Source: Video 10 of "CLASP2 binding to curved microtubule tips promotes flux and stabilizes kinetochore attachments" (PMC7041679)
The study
The authors deplete CLASP1 and CLASP2, which bind microtubule plus-ends and kinetochores, from human U2OS cells by RNAi. They then express RNAi-resistant CLASP2 versions with different domains mutated or removed, and test what each domain does in mitosis.

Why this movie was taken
It belongs to a live-imaging series with one video per CLASP2 version. Here the cells, after CLASP1 and CLASP2 RNAi, express only the C-terminal (kinetochore-binding) domain of CLASP2γ fused to mRFP, without its TOG domains and SxIP motifs. Left panel, merge: H2B-GFP (chromosomes) green, mRFP-CLASP2γ C-term red, microtubules (20 nM SiR-tubulin) magenta. Right panel: H2B-GFP alone in white. The cells also carry photoactivatable GFP–α-tubulin. Spinning-disk confocal, 60× objective; 11 planes 1 µm apart every 2 min. The printed clock is hours:minutes, from 00:00 to 01:30. No scale bar is visible in the supplied frames.

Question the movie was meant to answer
With this construct in place of the endogenous CLASPs, how does mitosis proceed, in its timing and in the behaviour of the chromosomes?

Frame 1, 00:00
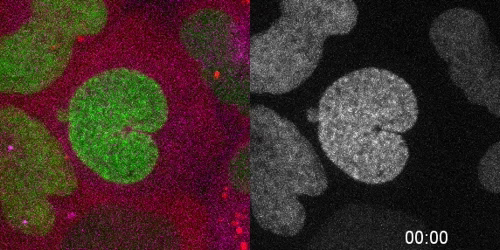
This human U2OS cell is about to build a spindle whose microtubules must attach to kinetochores, gather the chromosomes at the equator, and then separate them. In other work, CLASPs at kinetochores support the growth of attached microtubule plus-ends: TOG domains act on tubulin and the microtubule lattice, SxIP motifs bind EB proteins at growing tips, and the C-terminal domain docks the protein at kinetochores, partly through CENP-E. Here only that docking module replaces the endogenous CLASPs, so the experiment asks whether kinetochore targeting without the microtubule-regulating parts is enough for timely alignment and segregation.

The central cell is still before nuclear envelope breakdown, probably in late G2 or very early prophase. H2B-GFP fills a sharply bounded nucleus with fine granules, coarser than in the dimmer, smoother neighbouring nuclei, which suggests condensation is beginning, but no separate chromosomes are resolved. The mRFP C-terminal fragment is diffuse in the cytoplasm and largely kept out of the nucleus, and SiR-tubulin shows no spindle.

The nucleus has a deep cleft and a small H2B-positive body at its edge, either a bleb or a micronucleus. Together with the lobed neighbours, this could reflect earlier faulty divisions, though U2OS nuclei are often irregular anyway.

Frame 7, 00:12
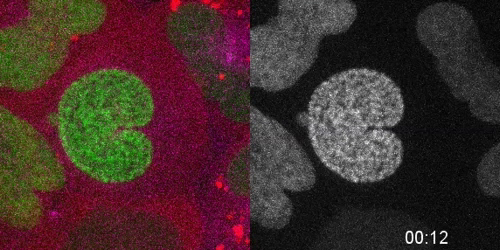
The central cell has now moved into prophase: its chromatin is condensing inside a nucleus that is still closed. The fine H2B-GFP granules gradually coarsen, most clearly from about 00:08, into short, thread-like clumps separated by darker gaps, while neighbouring nuclei keep their smoother texture. This supports the earlier guess that condensation was starting. In other work, condensin II and mitotic kinase activity drive this early compaction before the envelope opens; probably the same happens here, and nothing suggests that losing full-length CLASPs blocks it.

The nuclear border stays sharp and the mRFP C-terminal fragment remains largely outside, so the envelope still separates it from most of the chromatin. No kinetochore spots of the fragment and no distinct SiR-tubulin asters are resolved, so its docking has not yet been tested. The cleft persists, as does the small H2B-positive body, whose link to the main nucleus remains unclear. The mitotic timing that matters will start at envelope breakdown.

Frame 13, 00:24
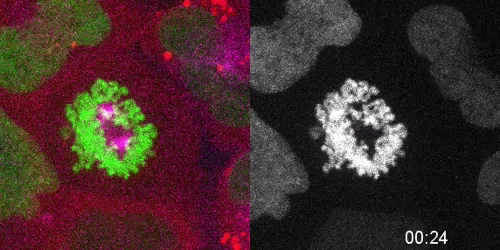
The cell has broken down its nuclear envelope and entered prometaphase. Condensation gains pace from about 00:16, and at 00:22 H2B-GFP resolves into thick threads. The mRFP C-terminal fragment, still kept out at 00:20, fills the nuclear space at 00:22 to nearly its cytoplasmic level, so the barrier fails between 00:20 and 00:22, the start of mitotic timing. By 00:24 the smooth nuclear outline is gone and the chromosomes have drawn together.

The spindle begins from two SiR-tubulin foci, probably centrosomal asters, which are already faintly visible from 00:14-00:16, one in the nuclear cleft and one over the nucleus beside it. They brighten sharply at 00:22, once the barrier is open, and by 00:24 are enclosed by a ring of chromosomes, so microtubule assembly and early spindle formation do not require full-length CLASPs here. In other cells such rings form as chromosomes gather around the nascent spindle. The close foci could mean a short spindle, incomplete pole separation or a tilted axis.

The pale spots near the foci are accounted for by SiR-tubulin overlapping chromatin; the C-terminal fragment shows no separate accumulation at kinetochores, although weak binding could be hidden by its cytoplasmic pool. The small H2B-positive body stays dim and separate, favouring a micronucleus over a bleb.

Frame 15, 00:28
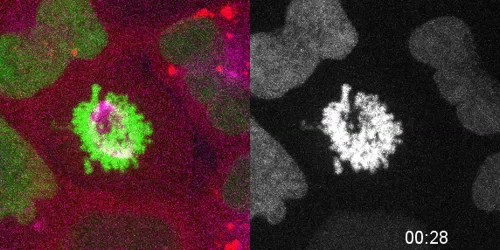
The prometaphase cell is drawing its chromosomes in around the young spindle. By 00:26 the H2B-GFP ring has tightened with its centre still open. By 00:28 chromosomes cover much of that centre, leaving a smaller gap around one SiR-tubulin-rich region, while the other focus overlaps chromatin. This fits a spindle tilted toward the viewer, though the poles may simply lie close together.

Dynein and CENP-E probably move the chromosomes along microtubules before stable end-on attachments form, so gathering does not visibly need the TOG domains or SxIP motifs. One arm-like chromosome now juts out near the exposed pole and a small one lies at the margin. Only about 6-8 minutes after envelope breakdown, such stragglers are expected and do not yet show an alignment defect.

The small H2B-positive body now trails a faint thread to the main mass, which weakens my micronucleus reading and favours a chromatin bleb or tethered fragment. Distinct kinetochore spots of the C-terminal fragment remain unresolved.

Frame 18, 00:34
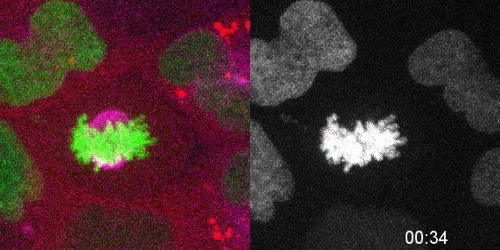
The cell has turned its chromosome ring into a rough equatorial band between two spindle poles, about 12-14 minutes after envelope breakdown. At 00:30 several chromosomes still lie around or beyond the SiR-tubulin-rich poles. By 00:32 only a few project poleward, and by 00:34 the polar stragglers have merged with the band. Congression is therefore well under way without the TOG domains or SxIP motifs, probably through CENP-E transport and growing end-on attachments. The band is still thick and ragged, so this is late prometaphase, not a settled metaphase plate.

The poles now sit on opposite sides of the chromosomes, so the spindle axis has come closer to the image plane. The spindle spans about three-quarters of the band's length. That alone is not abnormal, since a mock-treated cell of the same series has a spindle about 0.8 times its plate length. In U2OS cells depleted of both CLASPs, spindles settle at about half the control length (PMC4265759), so the pole spacing is worth following here; residual tilt could also foreshorten it.

The faint H2B-positive fragment stays outside the plate, its thread now barely traceable.

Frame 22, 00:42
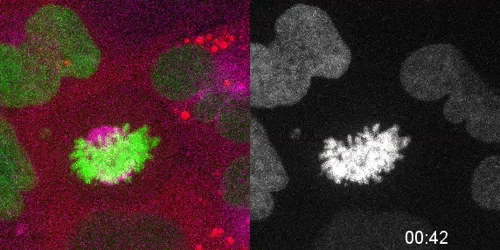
The cell is still in prometaphase, about 20-22 minutes after envelope breakdown. Its chromosomes gather into their narrowest band at 00:36-00:38, with SiR-tubulin-rich poles on both sides, but do not hold a tight plate. By 00:40 the band broadens by about a quarter and an arm-like chromosome projects poleward. By 00:42 that projection has shrunk, yet the mass is still wide, with individual arms and gaps showing, and chromatin covers most of one pole.

The band also turns slightly, perhaps as cortical dynein pulls on astral microtubules. A tilt of several degrees toward the viewer would make a reasonable plate look this much broader; unstable kinetochore attachments letting chromosomes scatter would look similar, and both may contribute. The pole-to-pole span barely changes as the band widens, so the tilt cannot have increased greatly, and the poles never move clearly apart.

No sister separation is visible, consistent with an unsatisfied spindle checkpoint. A mock-treated cell of the same series has already entered anaphase by this point after breakdown, whereas a cell rescued with full-length CLASP2 has not, so any delay is still modest. The H2B-positive fragment remains uncongressed, with no thread now visible.

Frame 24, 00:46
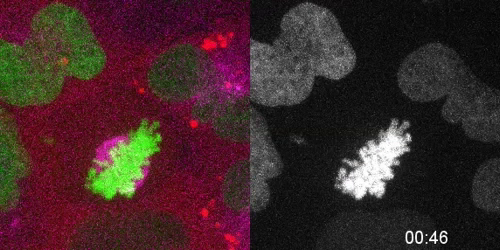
The cell remains in prometaphase, about 24-26 minutes after envelope breakdown, and its whole spindle is turning as the chromosomes re-form a narrower band. The chromosomes and the two SiR-tubulin-rich poles swing the same way, roughly 30 degrees from 00:42 to 00:46, so this is spindle rotation, probably driven by cortical dynein pulling on astral microtubules. Such pulling evidently does not need the TOG domains or SxIP motifs.

The band narrows a little as it turns, and both poles are again visible on its flanks. Either a small loss of tilt or renewed congression could explain this: the pole-to-pole span does not lengthen as the band narrows, so it does not favour tilt. The plate is still ragged, with arms reaching toward one pole and loose chromosome ends at its edges, so alignment is incomplete or unstable.

The poles stay pressed against the chromosomes, and their span has been nearly constant since 00:30, which makes strong foreshortening unlikely and a genuinely short spindle more likely. Sisters have not separated, and the H2B-positive fragment remains outside the plate.

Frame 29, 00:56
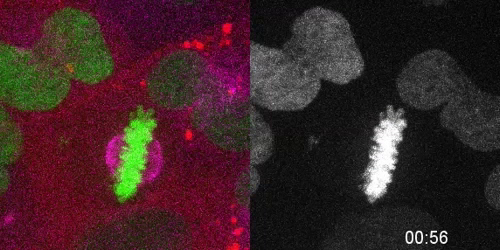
The cell has packed its chromosomes into a compact, metaphase-like plate by 00:56, about 34-36 minutes after envelope breakdown. Alignment is unsteady on the way: a chromosome or arm juts poleward at 00:48 and is largely drawn in by 00:50, one end of the band loosens again toward a pole at 00:54, and the narrowest plate follows two minutes later. Kinetochores are probably still correcting attachments and oscillating, so near-complete alignment is possible without the TOG domains or SxIP motifs, though slowly.

The spindle turns roughly another 30 degrees, mostly after 00:48, so cortical pulling probably continues. The plate is now nearly edge-on, which puts the spindle axis close to the image plane, yet the pole-to-pole span has hardly changed since 00:30 and is about 0.65 of the plate length. In the same series a mock-treated cell and a full-length CLASP2 rescue cell reach about 0.8. Tilt cannot easily explain the difference, so the spindle is very probably short for its plate, consistent with poor tubulin addition at kinetochores.

Sisters remain together, and the H2B-positive fragment stays outside the spindle. A second, smaller speck appears beside the plate at 00:54 but is not seen at 00:56.

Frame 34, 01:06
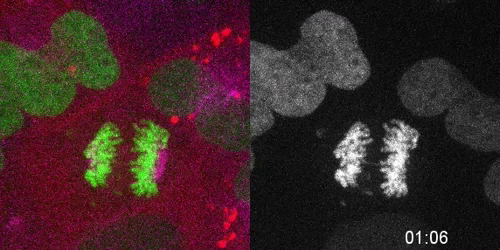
The cell enters anaphase between 01:04 and 01:06, about 42-46 minutes after envelope breakdown. Until then it holds its plate with minor corrections: an arm juts poleward at 01:00-01:02 and is drawn back by 01:04. Two minutes later two chromatid sets are well apart, their arms trailing toward the midzone. The checkpoint has therefore probably been satisfied, letting the anaphase-promoting complex activate separase to cut cohesin. In the same series a mock-treated cell takes about 14-18 minutes, a full-length CLASP2 rescue cell about 26-30, and a CLASP-depleted cell without rescue about an hour. This cell is therefore slow but falls short of the depleted one; with one cell each, the ranking is only suggestive.

The sets together span more than the metaphase pole-to-pole width, so the spindle must have elongated as well as pulled chromatids poleward. The short spindle can thus still segregate chromosomes quickly.

Segregation is not perfectly clean: a thin H2B-positive thread spans the gap, probably stretched or still-entangled chromatin, and faint pieces lie between the sets near one end. A second small fragment, glimpsed at 00:54 and seen steadily from 01:00, and the original one remain outside both sets, so either could form a micronucleus.

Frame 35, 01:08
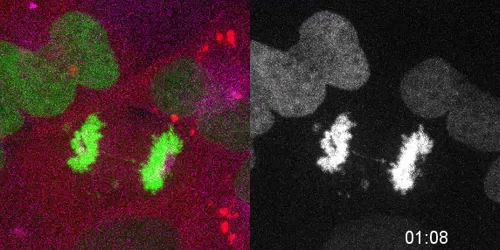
The cell drives its two chromatid sets further apart in anaphase, with their centres about 1.6 times as far apart as two minutes earlier. The SiR-tubulin cap still hugs the better-labelled set and the other set curves around a gap where its pole probably sits, so little chromosome-to-pole distance remains to close. Most of this step is therefore probably spindle elongation, through midzone sliding and cortical dynein pulling. A full-length CLASP2 rescue cell of the same series separates its sets by a similar factor over its first two minutes, so losing the TOG domains and SxIP motifs does not visibly slow this step, although no distinct midzone bundles are resolved.

Cytokinesis is probably starting too: an mRFP-poor dent appears on one side of the cell between the sets.

Trailing arms have shortened and each set looks denser and brighter, consistent with the compaction that in other cells precedes nuclear re-formation.

The H2B-positive thread has lengthened without a clear break and carries a bead near one set. This supports a real chromatin bridge, from entangled sisters or a fused chromosome. Faint fragments near the original plate's end have not joined either set, and the original body remains outside, so micronuclei are still possible.

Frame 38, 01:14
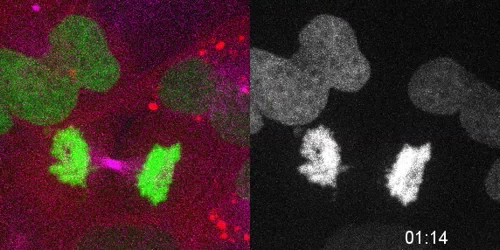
The cell moves from anaphase into telophase and cytokinesis, and the cleavage furrow probably gathers its midzone microtubules into one bundle. At 01:10 SiR-tubulin forms a diffuse patch between the chromatid sets, and the one-sided dent of 01:08 has become dark, mRFP-poor indentations on both sides. By 01:12 the patch is a bright, narrow bundle, still present at 01:14. RhoA-driven actomyosin contraction probably closes the furrow. CLASPs support the midzone in other cells, so assembly here is notable: TOG domains and SxIP motifs are not strictly required, though residual endogenous CLASP could help.

Separation slows to roughly 15-20% over six minutes, so most elongation is over. The sets broaden and lose projecting arms, probably as new nuclei begin to form, though no envelope marker shows this.

The chromatin bridge is no longer continuous from 01:10; it has broken or thinned below detection. A short stub remains on the set where the bead sat. One of the stray fragments appears swept toward the midzone at 01:10 and by 01:12 lies against the other set, so the protrusion there may be that fragment rather than, or as well as, the bridge's other end. The original body stays outside that same set, still a likely micronucleus.

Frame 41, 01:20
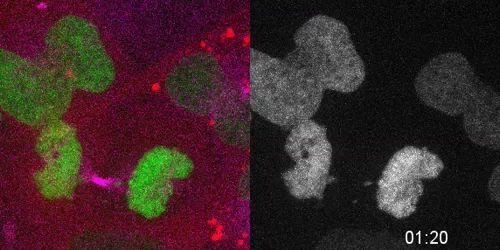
The daughters are in telophase and rebuilding interphase nuclei: their chromatin decondenses from 01:16 onward as each mass swells, smooths its outline and loses H2B-GFP brightness. Spreading the same histone through a larger volume would dim it, although focus may contribute in the dimmer daughter. Phosphatases reversing Cdk1 phosphorylation, together with nuclear envelope assembly and import, probably drive this. The mRFP C-terminal fragment supports it: from 01:16 to 01:20 it becomes progressively depleted from the brighter daughter's nucleus, falling to about 0.8 of the surrounding cytoplasm, so a barrier is probably re-forming there. The other daughter overlaps its neighbour and shows no clear exclusion yet.

Both nuclei become indented on their poleward sides, probably around the centrosomes. Their facing edges stay about equally far apart, so the growing centre-to-centre distance mostly reflects nuclear expansion. The SiR-tubulin bundle persists between them, consistent with a maturing midbody; abscission is not seen.

One protrusion facing the midbody still clings to its nucleus, the one where the swept fragment settled. The bridge stub on the other side is a separate speck by 01:20, with a fainter speck nearby, leaving possible micronuclei. The original H2B-positive body is no longer distinguishable where its daughter nucleus meets a neighbour, so its fate is unclear.

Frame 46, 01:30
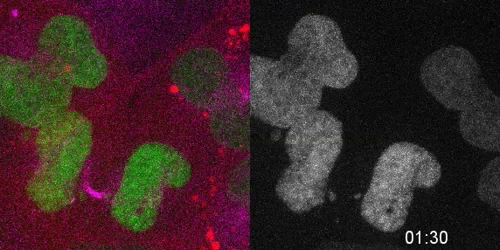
The daughters are returning to interphase. Their nuclei keep enlarging, their outlines turn from ragged to smooth, and H2B-GFP spreads into a dimmer, finer texture, probably through nuclear import, envelope growth and chromatin decondensation. The brighter daughter's nucleus now holds the mRFP C-terminal fragment at about three-quarters of the cytoplasmic level, approaching the exclusion seen before mitosis, so its nuclear barrier is probably largely restored; exclusion is weaker in the other. The gaps in the daughter nucleus touching its neighbour fill in by about 01:28, while its sister shows a small dark hole, perhaps a re-forming nucleolus. The facing nuclear edges move closer by about a third, probably as the nuclei expand and the daughters respread.

The SiR-tubulin midbody bundle becomes thinner and bent but persists, so abscission is not shown.

The last protrusion rounds into a separate body by 01:26, leaving H2B-positive fragments on both sides of the midbody. These are probably micronuclei, one from the broken bridge and the other from the swept fragment or the bridge's other end. Another small body emerges beside the first daughter near its neighbour and could be the original fragment. Thus, this cell divides after slow alignment and a short spindle, but with imperfect segregation. It is slower than single mock and full-length rescue cells of the series, but one cell cannot prove the fragment's effect.

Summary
A dividing cell attaches spindle microtubules to kinetochores, aligns its chromosomes, and separates sisters once the checkpoint is satisfied. CLASPs normally help attached plus-ends grow. This cell condenses its chromatin and loses its nuclear envelope at 00:20-00:22, when the mRFP fragment floods the nuclear space. Its chromosomes ring two closely spaced SiR-tubulin foci, faintly visible from 00:14-00:16, tighten around them by 00:28, and form a rough equatorial band by 00:34. That band stays ragged and alternately broadens and narrows, through modest tilt, unstable alignment or both, while the spindle rotates; a compact plate appears only at 00:56. The pole-to-pole span stays nearly constant from 00:30, ending at about 0.65 of the plate length, so the spindle is very probably short.

Anaphase begins between 01:04 and 01:06, and the chromatid sets move rapidly apart through 01:08, joined by a thin chromatin bridge. A furrow dents one side at 01:08 and both by 01:10, and midzone microtubules form a bundle by 01:12. From 01:16 to 01:30 the daughter nuclei expand and decondense, and at least one excludes the mRFP fragment again, with H2B-positive fragments beside them. The midbody bundle persists, so abscission is not shown.

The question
With this construct, the cell completes chromosome segregation, but alignment is slow and segregation imperfect. Envelope breakdown to anaphase takes about 42-46 minutes. In the same series, single cells take about 14-18 minutes after mock treatment, 26-30 with full-length CLASP2, and about an hour after CLASP depletion without rescue. Chromosomes form a band within 12-14 minutes but need 34-36 for a compact plate (00:34-00:56), and arms still project at 01:00-01:02. Sisters separate at 01:06 with a bridge and stray fragments (01:08), and likely micronuclei remain at 01:30.

The movie answers partly. The ranking fits a fragment that rescues timing poorly, but each condition is one cell, depletion level is unknown, and the fragment's kinetochore localisation is not resolved. It cannot establish that missing TOG domains or SxIP motifs cause these features.

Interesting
1. The short metaphase spindle still separates chromatids fast: their distance grows about 1.6-fold from 01:06 to 01:08, much as in the full-length rescue cell. The spindle is shorter relative to its plate (about 0.65) than in the mock and rescue cells (about 0.8), as expected from CLASP-depleted U2OS cells (PMC4265759). Kinetochore-dependent length control may be impaired while midzone sliding or cortical pulling remains. I am fairly confident of the shortness, less of the mechanism. Pole markers in 3D, photoactivated tubulin for flux, and PRC1 or dynein perturbation would test it.

2. The bridge disappears by 01:10, and by 01:26 separate bodies flank the midbody, one probably from the bridge and one possibly a stray fragment. The bridge could reflect entangled or fused chromosomes, or merotelic attachment; the H2B-positive body before mitosis suggests earlier instability, but the cleft nucleus says little, since the full-length rescue cell has one too. The bridge is clear, its cause and any micronuclei uncertain. Centromere, PICH, lamin and DNA-damage markers across many cells would help.

3. The spindle rotates about 60 degrees between 00:42 and 00:56. Cortical dynein may pull strongly, or a short spindle may be poorly anchored. Rotation is not special to this construct: the mock plate turns about 25 degrees and the rescue plate about 40 before anaphase. I am confident of the rotation, but its link to CLASP is a guess. Measuring rotation in 3D across constructs, with LGN or dynein depletion, would test it.

